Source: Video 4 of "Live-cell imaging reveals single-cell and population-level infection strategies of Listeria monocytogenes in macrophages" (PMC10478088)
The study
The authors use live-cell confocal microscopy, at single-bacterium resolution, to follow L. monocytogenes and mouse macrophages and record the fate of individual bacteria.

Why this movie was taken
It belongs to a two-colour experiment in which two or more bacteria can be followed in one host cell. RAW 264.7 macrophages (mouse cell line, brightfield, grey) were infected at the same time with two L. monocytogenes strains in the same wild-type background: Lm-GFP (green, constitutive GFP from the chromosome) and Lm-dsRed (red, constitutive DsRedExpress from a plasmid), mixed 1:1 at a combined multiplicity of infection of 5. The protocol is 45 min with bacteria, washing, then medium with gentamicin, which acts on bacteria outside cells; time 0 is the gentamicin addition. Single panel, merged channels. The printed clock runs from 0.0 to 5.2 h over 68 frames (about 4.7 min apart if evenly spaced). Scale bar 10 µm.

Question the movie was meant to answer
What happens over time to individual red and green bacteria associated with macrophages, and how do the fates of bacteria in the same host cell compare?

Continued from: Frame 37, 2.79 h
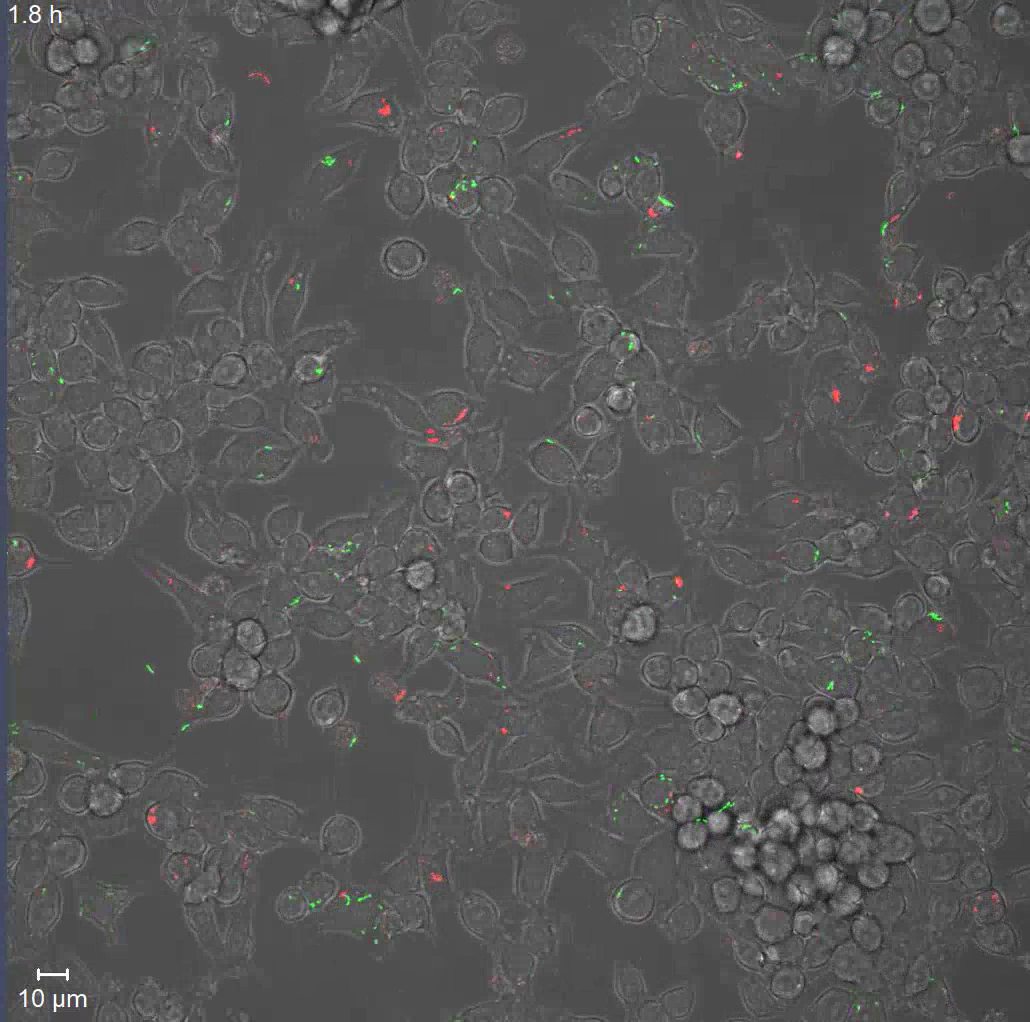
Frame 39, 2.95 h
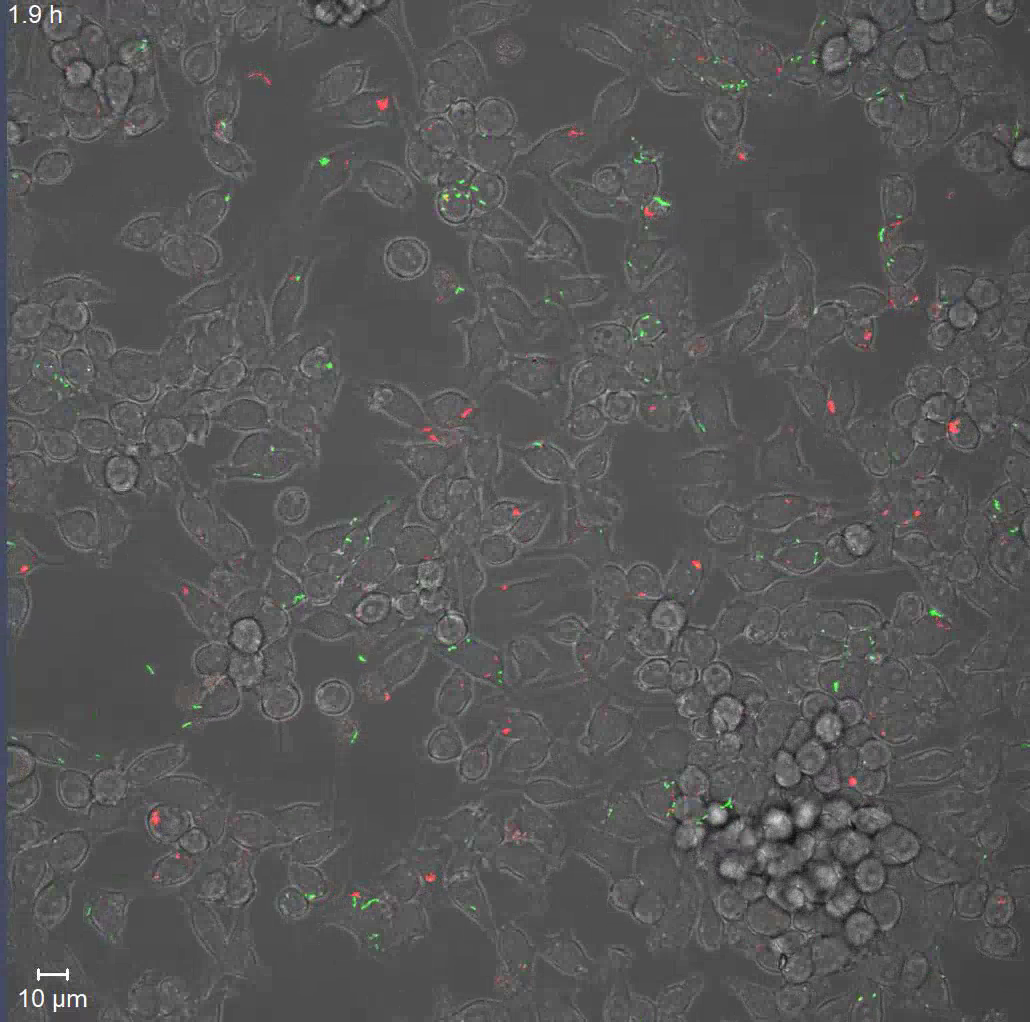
The infection stays in its early-growth phase; this roughly six-minute step mainly rearranges bacteria and tests earlier signs of division. The kinked GFP chain at the edge of the rounded pile persists but bunches up, still compatible with linked daughters. The second group deeper in the pile vanishes within about three minutes, so it was probably a focus change. The bent GFP group just above the pile is compact again and is weak evidence of division, but the host above it keeps its several GFP spots.

In the lower mixed infection, GFP rods regroup into a short curved chain beside the DsRed cluster, with others nearby. In an upper host, GFP rods loosen toward a touching macrophage, which could be cell-to-cell spread or merely overlapping hosts. Neither strain clearly gains.

Left of the pile's lower edge, the round macrophage with the plate-like band and a GFP rod at its rim divides: within one frame two adjoining cells take its place. An infected macrophage can therefore complete mitosis here. Its GFP rod is not clearly visible straight afterwards, so which daughter inherits it cannot be read.

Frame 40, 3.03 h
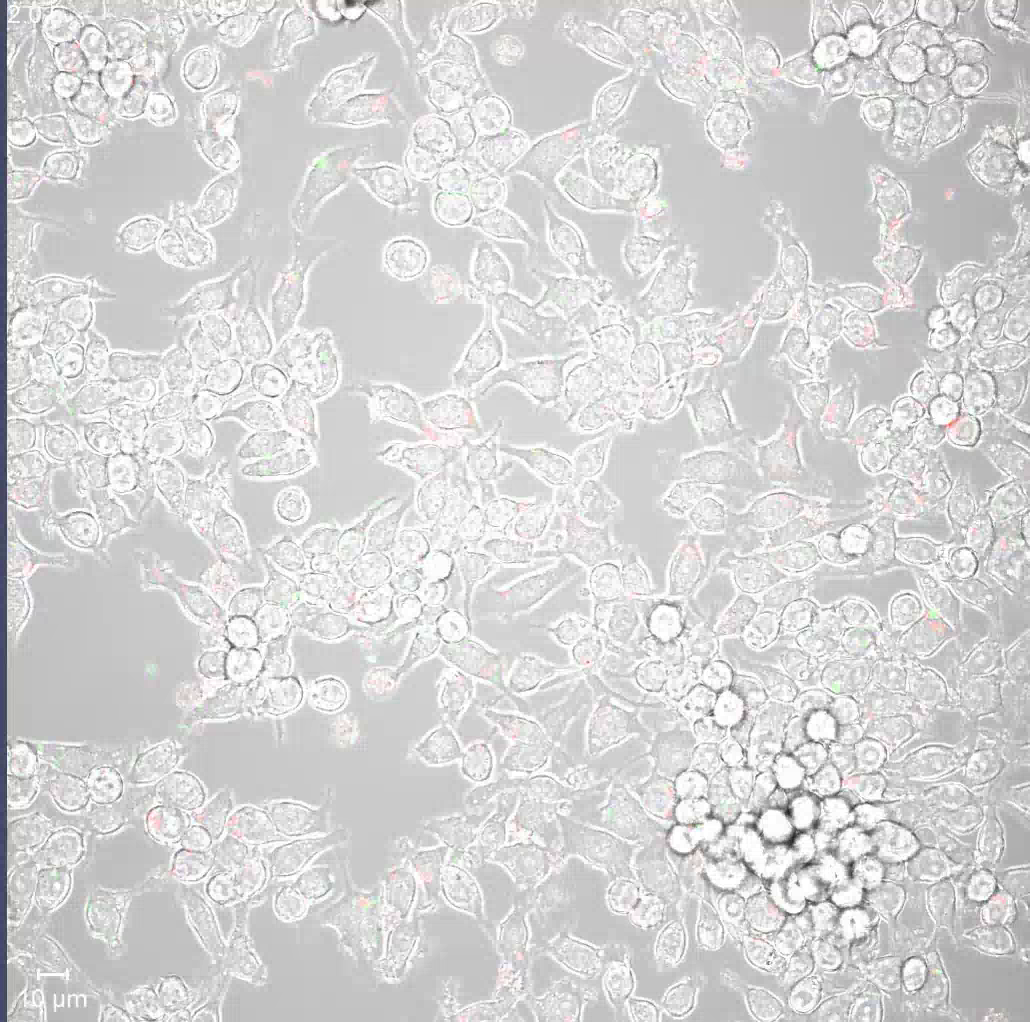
The infection shows no definite change in bacterial fate over this step of about three minutes (clock now 2.0 h), too short for a division cycle. GFP and DsRed fade together across the whole field, including the lone GFP rod on bare substrate, while the transmitted-light image brightens abruptly. The fading is therefore an imaging change, not synchronized killing or acid quenching, and rods can no longer be counted.

What stays readable points to persistence: the lower mixed infection retains GFP beside DsRed, and the rounded macrophage to its left keeps its large DsRed cluster at one edge. Hosts remain active; one left-side macrophage carrying DsRed now shows a longer, frayed process reaching onto open substrate.

Several small, rounded, granular bodies carrying speckled DsRed-channel signal stand out without a smooth cell margin. Several have stayed nearly in place since time 0, so they are probably dying macrophages or remnants that largely predate this infection's outcome, and some faint granular signal noted earlier may be autofluorescence rather than degraded bacteria. Infection cannot be assigned as their cause.

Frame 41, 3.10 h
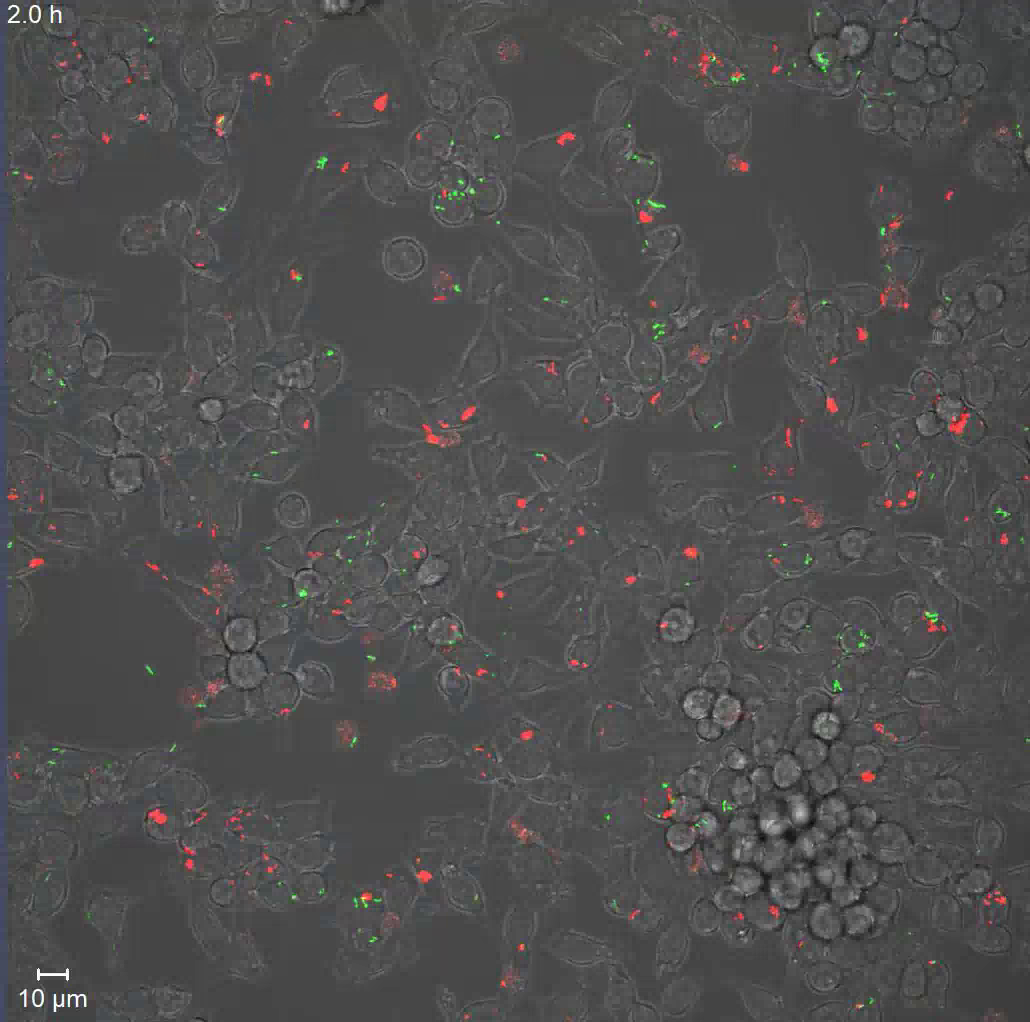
The infection continues without a detectable change in fate: both strains return to view, including the lone GFP rod on bare substrate, still single, and the printed clock stays at 2.0 h. DsRed comes back far brighter than before the flash, with about five times more area above the same threshold, even for rods lying outside cells. Bacteria cannot multiply like that in minutes, so DsRed detection or display was raised here. From now on DsRed can be compared only with later frames, and many newly obvious DsRed spots were probably present but too dim to see.

In the lower mixed infection, several GFP rods still lie beside DsRed bacteria, and a large DsRed clump sits in an adjoining cell. The upper mixed group also persists, GFP bundle beside DsRed cluster, on the granular patch where its host's outline was lost. Neither strain has clearly won. DsRed rods along the left-side macrophage's process out to its tip become readable, probably carried by host extension.

The granular bodies now show dense DsRed-channel speckle because of the same gain, with little GFP and distinct GFP rods beside some. These rods could be released, newly exposed to gentamicin, or simply adjacent; their fluorescence does not establish viability.

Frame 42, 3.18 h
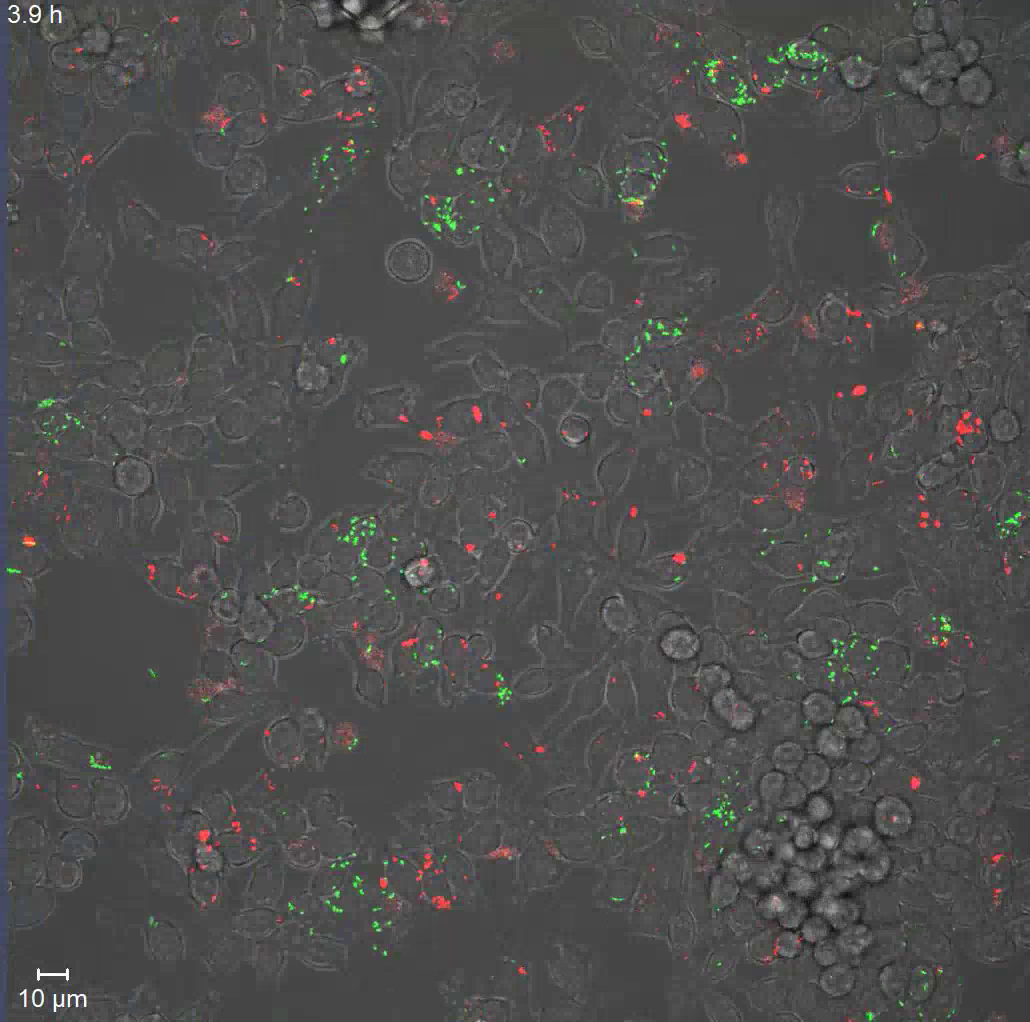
GFP bacteria have now clearly entered intracellular replication in a subset of macrophages. The printed clock jumps from 2.0 to 3.9 h, enough for about two hourly divisions, so individual lineages cannot be traced. GFP area roughly doubles although the lone GFP rod outside cells is dimmer and still single. Around fifteen hosts, including those at the edge of the rounded pile, just above it, in the lower mixed infection and near the top, now hold roughly a dozen to several dozen rods. Their wide scatter favours cytosolic growth, though no actin tails are resolved.

DsRed behaves differently overall: its area hardly changes across the gap, and many clusters stay compact, perhaps held in vacuoles, dead or slowed by plasmid burden. But it is not inert. In the cell adjoining the lower mixed infection, a single large clump and a few spots become about a dozen spots and clumps, with roughly three times the area, so DsRed bacteria probably replicated there.

The upper mixed group stays as a GFP bundle against a speckled DsRed patch, while the intact macrophage beside it, which held only a few GFP rods, fills with GFP. GFP rods beside granular bodies have barely increased either, which suggests growth depends on a healthy host.

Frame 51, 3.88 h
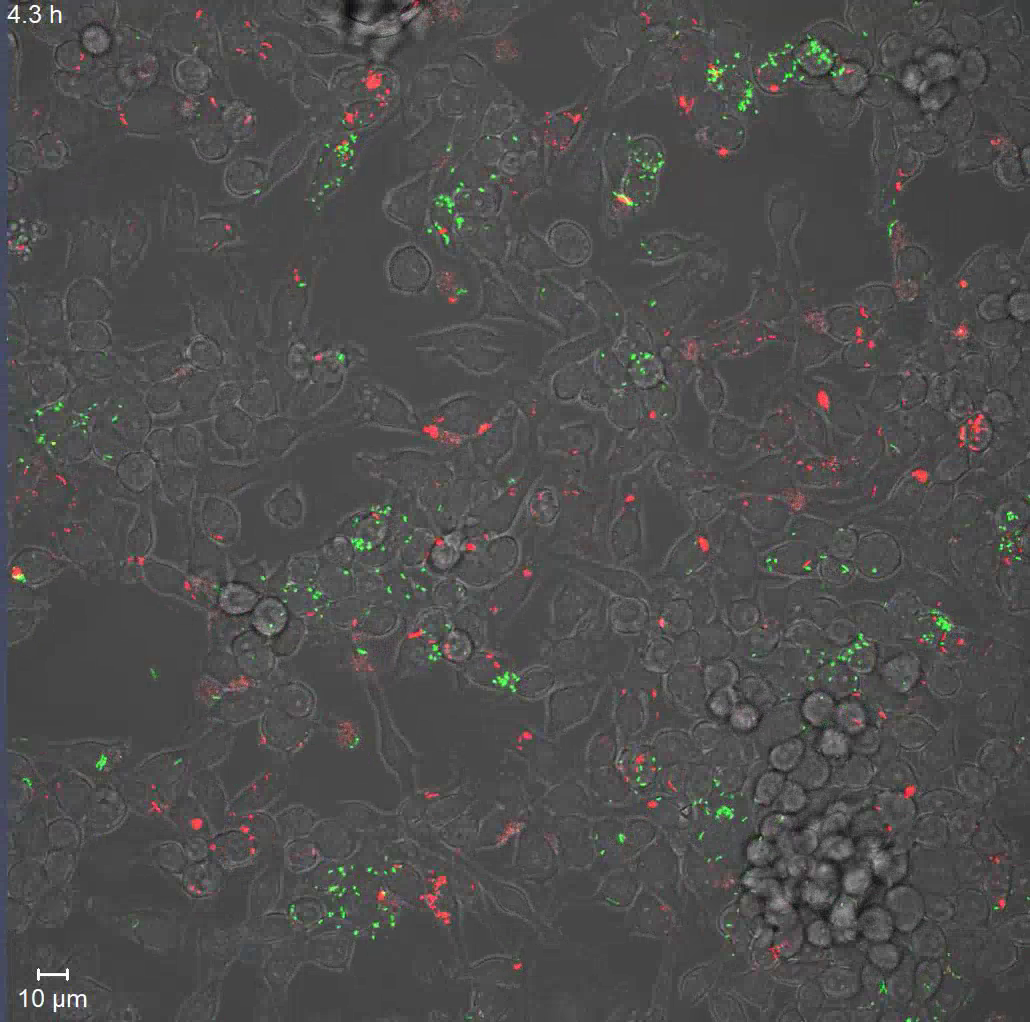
The replicating GFP bacteria disperse further through their hosts with little net gain: over 0.4 h (clock now 4.3 h), under half an hourly division, total GFP signal rises only about 6%. In the lower mixed infection, GFP rods spread more widely through the host area. In the cell adjoining it, the DsRed bacteria remain as two or three clumps and several separate spots, with little change in area.

An upper macrophage scatters GFP rods around its body, while the tight GFP-DsRed group at its pole stays unchanged. That group lies on the speckled patch left where an earlier host lost its outline, so it probably shows bacteria stalled with a dead or damaged cell rather than a confined fraction within the same host.

DsRed bacteria are not uniformly static elsewhere: many discrete spots now lie along a stretched macrophage, and a packed clump in a rounded one on the right loosens around the cell's rim without gaining area, so this looks like spreading rather than growth.

One GFP-laden macrophage in mid-field contracts and rounds early, then stays rounded with its bacteria. It may be entering mitosis or suffering infection damage; neither daughters nor lysis is visible. The lone GFP rod outside remains single.

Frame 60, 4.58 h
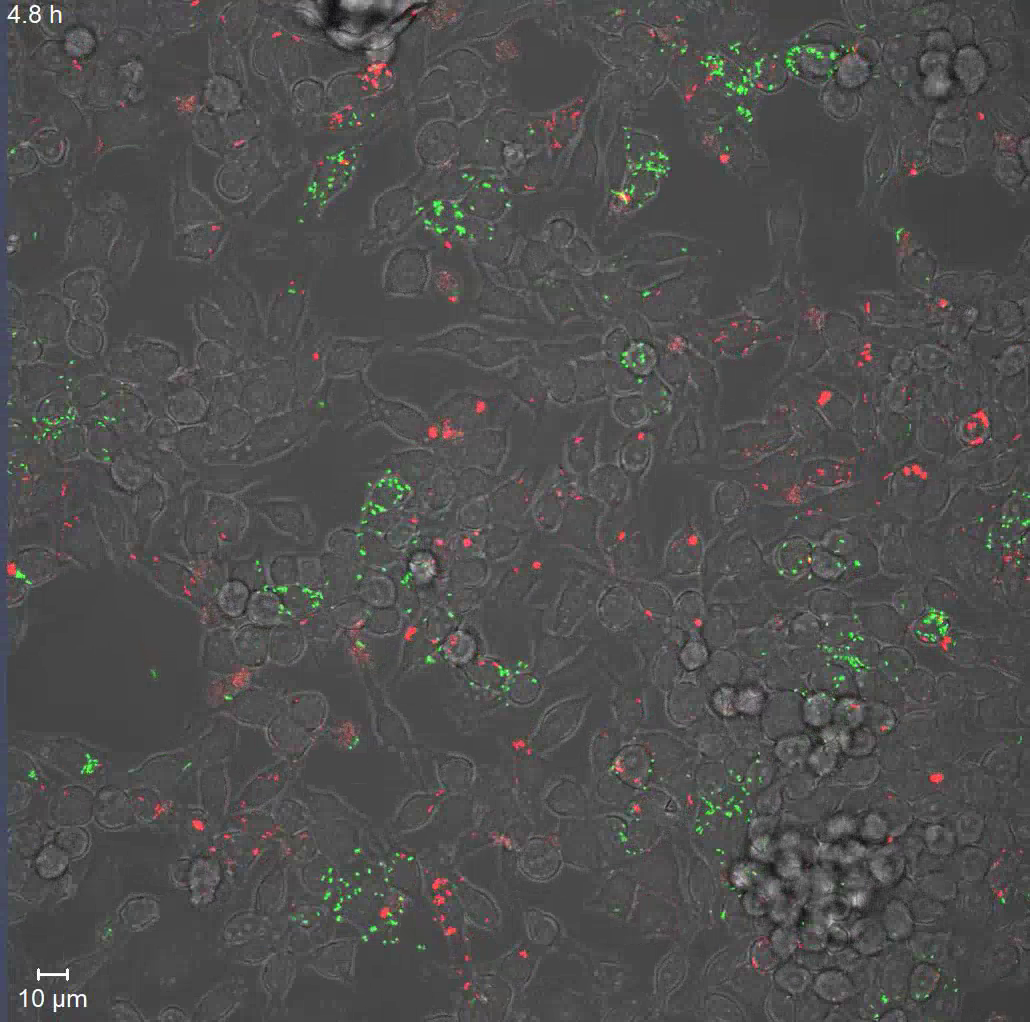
The GFP bacteria are still multiplying inside permissive macrophages while spreading through the cytoplasm. Over about 0.5 h (clock now 4.8 h), roughly half an hourly division, total GFP signal rises about 20% while the lone GFP rod outside stays unchanged, and several upper hosts become visibly denser. In some, rods line a clear central area, probably the nucleus. This fits free cytosolic bacteria better than a tight vacuole, though many small vacuoles could look similar.

In mid-field, a compact GFP group loosens progressively and ends around an adjoining round macrophage. This could be ActA-driven cell-to-cell spread or overlapping hosts; no actin tails are resolved.

DsRed does not gain across the field and differs among hosts: beside the lower mixed infection the group strings out along its stretched host, and on the right the loosened clump comes to ring most of its rounded macrophage, while other clumps stay tight. Neither group shows a clear net gain in area here, so redistribution within the host is the simpler reading. The GFP-laden rounded macrophage still shows no clear daughters or lysis, and the lone extracellular GFP rod remains single.

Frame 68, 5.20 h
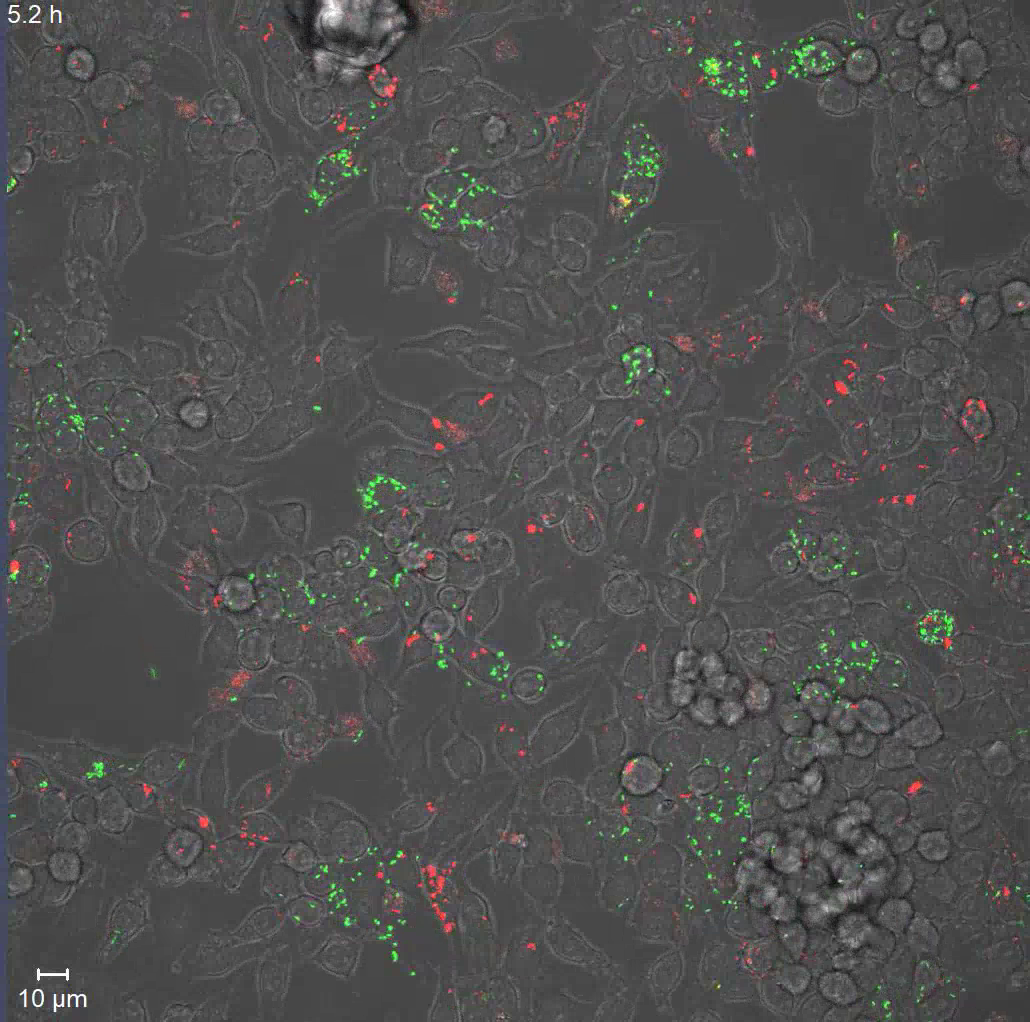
GFP bacteria are still replicating in permissive macrophages: in 0.4 h (clock now 5.2 h) total GFP signal rises by about a quarter, and the number of separate GFP objects climbs similarly, while the lone extracellular rod is no brighter. That fits a division roughly every hour or somewhat longer, spread over dispersed, probably cytosolic bacteria. Upper hosts are densely loaded, and on the right a macrophage rounds up with GFP rods throughout its body and DsRed bacteria inside and at its edge. Left of mid-field, GFP rods scatter among touching neighbours, compatible with ActA-driven spread or host movement.

DsRed does not rise across the field, but beside the lower mixed infection the DsRed group gains roughly a third in area as it fills its stretched host, so slow growth there is likely. Other DsRed clumps on the right realign into rows without a clear gain.

Near the pile, two rounded macrophages become a cluster of about eight, mostly without visible bacteria; they probably aggregate or detach independently of heavy infection. A mixed-infected neighbour swells into a smooth sphere, perhaps entering mitosis or being damaged. No mass lysis follows.

